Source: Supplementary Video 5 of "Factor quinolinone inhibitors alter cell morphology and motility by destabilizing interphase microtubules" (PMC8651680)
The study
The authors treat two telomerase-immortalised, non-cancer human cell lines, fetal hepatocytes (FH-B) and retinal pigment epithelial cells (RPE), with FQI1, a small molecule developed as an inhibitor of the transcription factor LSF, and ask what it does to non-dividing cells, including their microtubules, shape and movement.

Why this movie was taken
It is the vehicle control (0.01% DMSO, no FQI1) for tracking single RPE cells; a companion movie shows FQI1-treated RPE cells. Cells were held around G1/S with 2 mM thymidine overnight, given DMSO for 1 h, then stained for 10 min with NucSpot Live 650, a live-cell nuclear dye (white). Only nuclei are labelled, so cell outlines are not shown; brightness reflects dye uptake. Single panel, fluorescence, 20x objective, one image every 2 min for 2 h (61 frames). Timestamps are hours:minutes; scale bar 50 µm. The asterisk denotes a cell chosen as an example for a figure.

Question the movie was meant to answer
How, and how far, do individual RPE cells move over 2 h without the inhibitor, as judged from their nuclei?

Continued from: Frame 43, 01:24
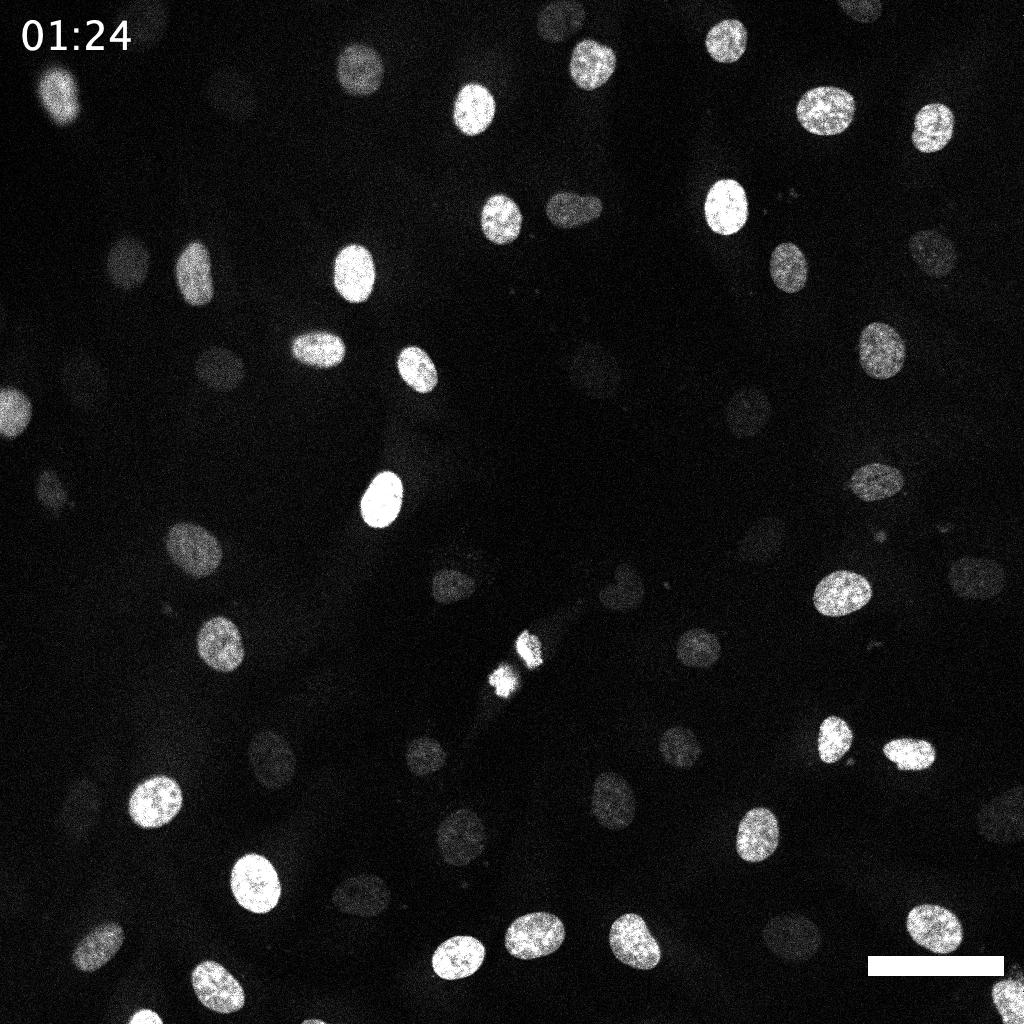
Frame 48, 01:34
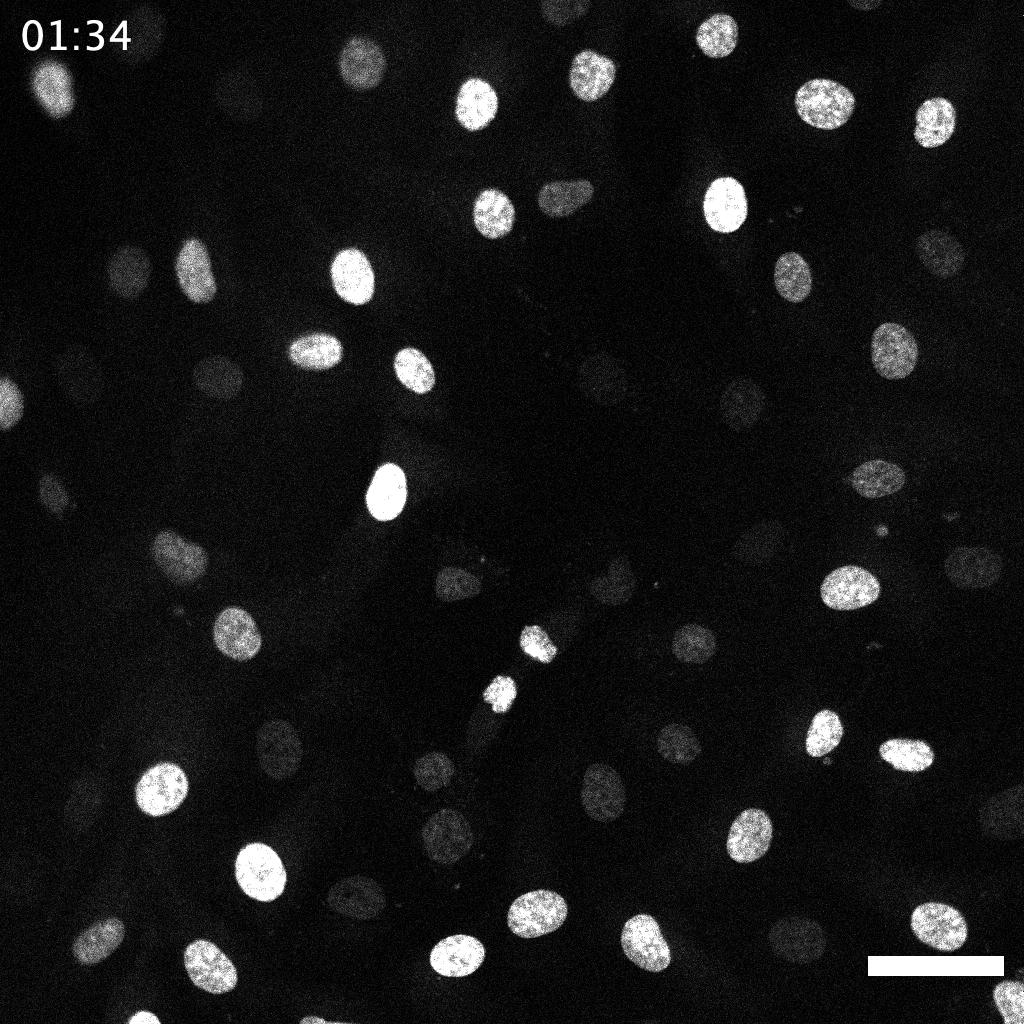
The younger daughter cells are now probably respreading and pulling away from each other. After the near-halt in telophase, their nuclei part steadily from about 15 to 23 µm, a little under 1 µm/min, far slower than the anaphase jump, so traction on the substrate probably drives this rather than the spindle. The faint cytoplasm ahead of the lower daughter broadens into a wedge pointing away from its sister, and the nuclei travel along the mother cell's former axis. Their chromatin swells but stays lobed, as decondensation continues.

The older daughters at lower right have smoother nuclei and part only from about 28 to 32 µm, while the faint pair reaches about 70 µm.

Interphase crawling remains individual: left of the dividing pair, two neighbouring nuclei move about 6 and 7 µm in opposite directions, well beyond the roughly 1 µm shared by the whole field. The first, the asterisked cell's large neighbour, becomes indented by 01:32–01:34, perhaps squeezed by actin or microtubules, though a turning nucleus could look similar.

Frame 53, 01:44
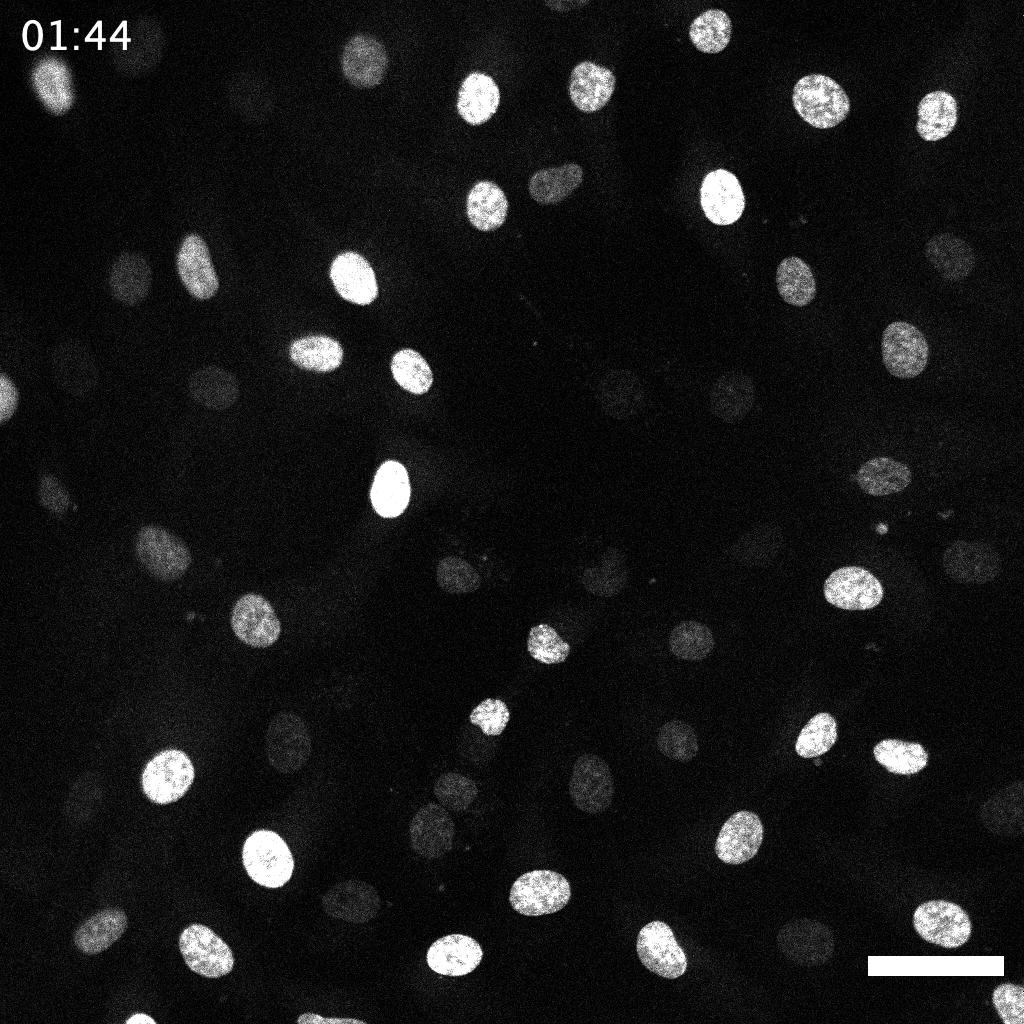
The younger daughters keep crawling apart as they reform interphase nuclei. Their nuclei part from about 24 to 35 µm, roughly 1 µm/min and still along the mother's axis, so the traction reading holds. The chromatin loosens into a speckled texture and the outlines smooth, but each nucleus keeps a notch on the side away from its sister, facing the faint cytoplasm ahead. Early G1 nuclei often stay hollow where the spindle pole was, so the centrosome probably sits there.

The older daughters at lower right have almost stopped separating, at about 32 µm, and shift slightly together. The faint pair widens from about 70 to 80 µm as its lower member travels about 10 µm past a neighbouring nucleus.

The two neighbours left of the dividing pair continue apart, about 6 and 8 µm, showing persistent crawling. The first nucleus loses its indentation, so that was a transient deformation, perhaps cytoskeletal squeezing, or a turning nucleus.

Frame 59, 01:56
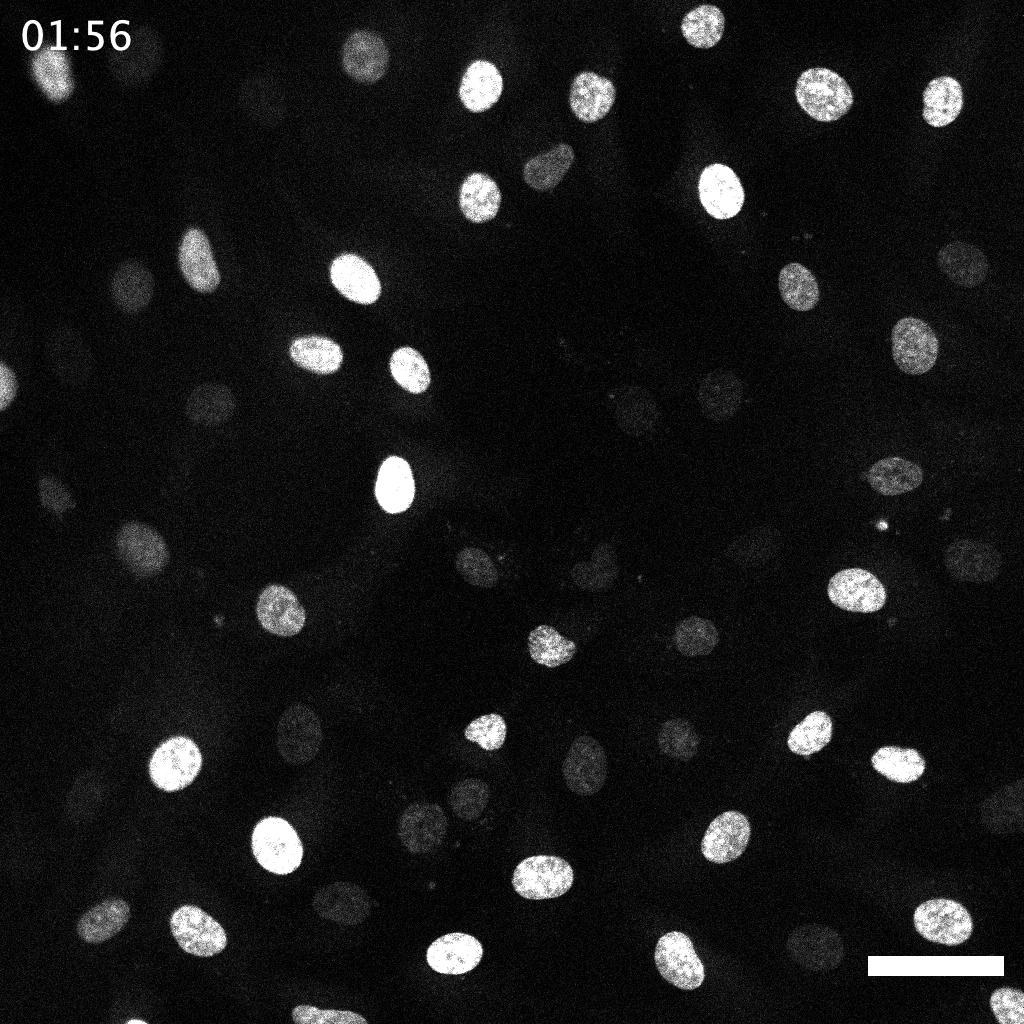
The younger daughters slow their separation. Their nuclei part only from about 35 to 40 µm, roughly 0.4 µm/min, less than half the previous rate, and nearly all of that is the lower daughter advancing. The upper one barely moves, so traction has become unequal. The lower nucleus changes from notched to triangular, and the upper draws out a blunt tip, so the notches I linked to the centrosome may instead reflect cytoskeletal pulling or squeezing of soft, recently reassembled nuclei. A very faint strand lies between them, possibly trailing cytoplasm or a remaining cytokinetic bridge.

The faint pair widens from about 80 to 86 µm, while the older daughters stay near 32–34 µm.

The two interphase neighbours to the left keep crawling apart, about 8 and 10 µm, so their direction has persisted for over 20 min. Three bright nuclei clustered farther up shift about 1 µm or less, yet since 00:24 they had travelled roughly 11–15 µm, all to the same side. Baseline RPE motility is therefore cell-specific and changes over time: persistent movers crawl beside cells that have come to rest.

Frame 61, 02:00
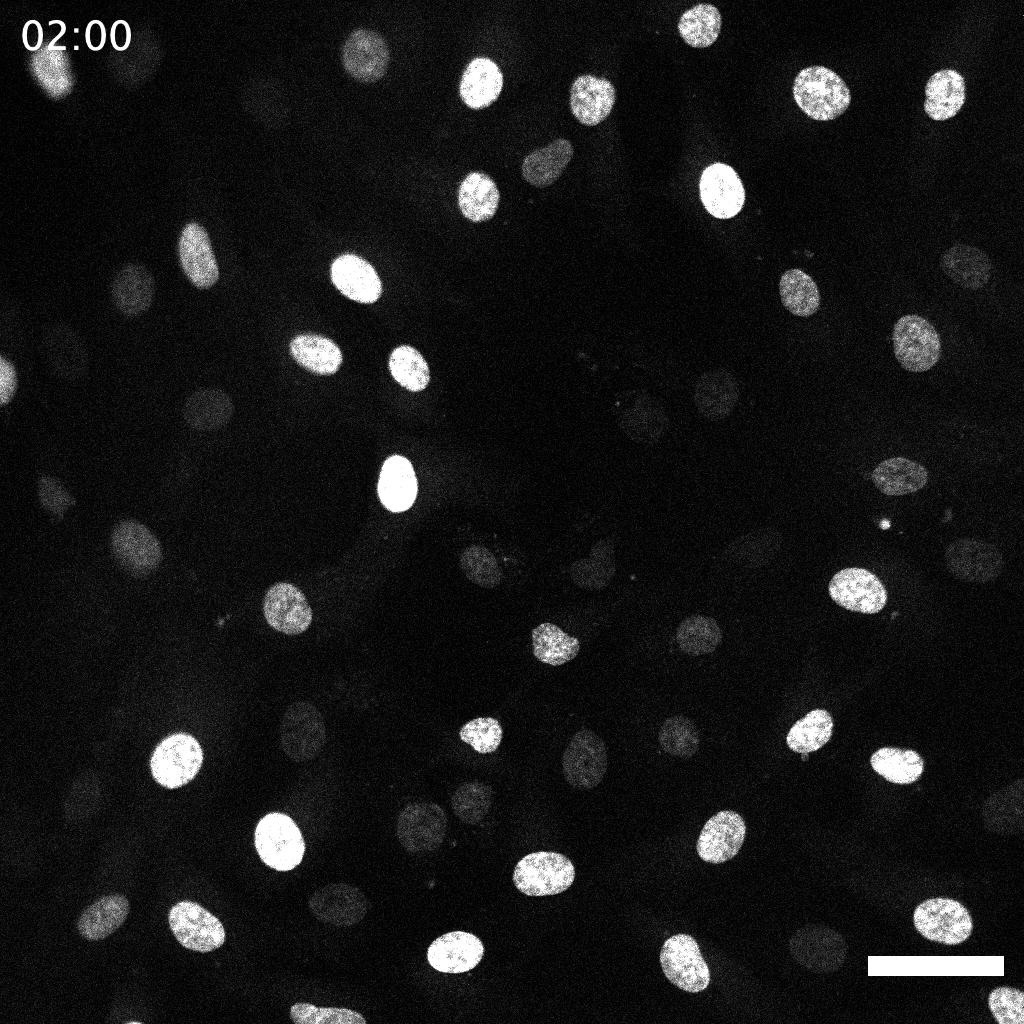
The younger daughters keep crawling apart, so their slowdown looks more like an irregular pause than a settling-down. Their nuclei part from about 40 to 43 µm in 4 min, with the lower daughter still doing most of the travel once slight drift is allowed for. Its nucleus rounds out but keeps a small point on the side it is moving toward, as if cytoskeletal pulling or squeezing still shapes a soft early-G1 envelope. The older daughters hold near 34 µm, and the faint pair reaches about 87 µm.

The two interphase neighbours on the left keep their opposite courses, gaining about 4 µm between them, while the three clustered bright nuclei stay put. No new cell condenses its chromatin.

Over 2 h, then, DMSO-treated RPE cells move mostly individually: persistent crawlers pass resting cells, and nuclei travel in many directions on top of a small common shift toward the upper edge, which may be residual stage drift. Fast segregation and daughter respreading, from three divisions that escaped the thymidine hold, need separating from interphase crawling when tracks are compared with FQI1.

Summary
RPE cells crawl by pushing actin-driven fronts, gripping the substrate and contracting their rears, while cytoskeletal links carry the nucleus; NucSpot shows only that nucleus. Dye loading and stage drift dominate the first 6 min. From about 00:24, interphase cells travel at very different rates. Two neighbours left of the later division site, one of them the asterisked cell's large neighbour, diverge persistently to 02:00, while the asterisked cell advances slowly. Three clustered nuclei move 11–15 µm the same way, then come to rest.

Thymidine does not stop every division: three cells divide. A faint cell already at metaphase in the first minutes splits at 00:14–00:16, and its daughters end about 87 µm apart. The lower-right cell reaches prometaphase at 00:20–00:24 and splits by 00:36. The elongated cell below the asterisked one enters mitosis around 00:46–00:50 and separates its chromatids at 01:08–01:10. Spindle forces probably drive each fast split. In the last two, the sisters then fall back a few micrometres before the daughters respread and crawl apart, from about 15 to 42 µm between 01:24 and 02:00 in the last.

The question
The movie answers this well for nuclei. Between 00:24 and 02:00, 40 tracked interphase nuclei undergo net shifts of roughly 4–47 µm. After removing the median shift common to the field (about 9 µm), the median is 19 µm, about 0.2 µm/min, and most lie between 7 and 37 µm. The asterisked nucleus covers about 22 µm, or 15 µm corrected; the diverging neighbours cover about 36 and 45 µm, each about 41 µm corrected. Motility is cell-specific, and much of it is persistent.

Most nuclei shift net toward the upper edge, though about one in five go the other way. The companion FQI1 recording shows a shift in the same direction, largest early, so the stage probably contributes. Once it is removed, close neighbours are only slightly more aligned than chance. Nuclear movement inside stationary cells cannot be excluded, and this movie alone cannot judge any effect of FQI1.

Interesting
1. Three divisions occur among about 60 nuclei in 2 h, perhaps not far below a freely cycling population, though three events are few. A single thymidine block leaves cells both at G1/S and trapped within S phase [PMC8509769]. Cells already past S when it was added would probably have divided overnight, so leakage through S seems likelier. I am sure of the divisions, unsure of the cause. EdU pulses or a FUCCI reporter would distinguish these.

2. The elongated cell's nucleus travels about 30 µm along its faint process by 00:40, then its sisters separate on that axis. This could be nuclear centring before division rather than crawling. In other work, cells align spindles with their interphase axis despite rounding up, an effect attributed to retained adhesions and retraction fibres [PMC7521479]. Moderately sure of the axis, unsure of the mechanism. Membrane and tubulin labels, dynein inhibition or micropatterns would test it.

3. New daughter nuclei are notched, then triangular or pointed, at 01:34–02:00. Soft early-G1 envelopes may be shaped by pulling or by the centrosome. One older daughter was notched partly toward its sister around 00:54–01:18, so the centrosome may not explain every notch. The shapes are clear; the cause is a guess. Image lamin and centrosomes, and disrupt LINC complexes.

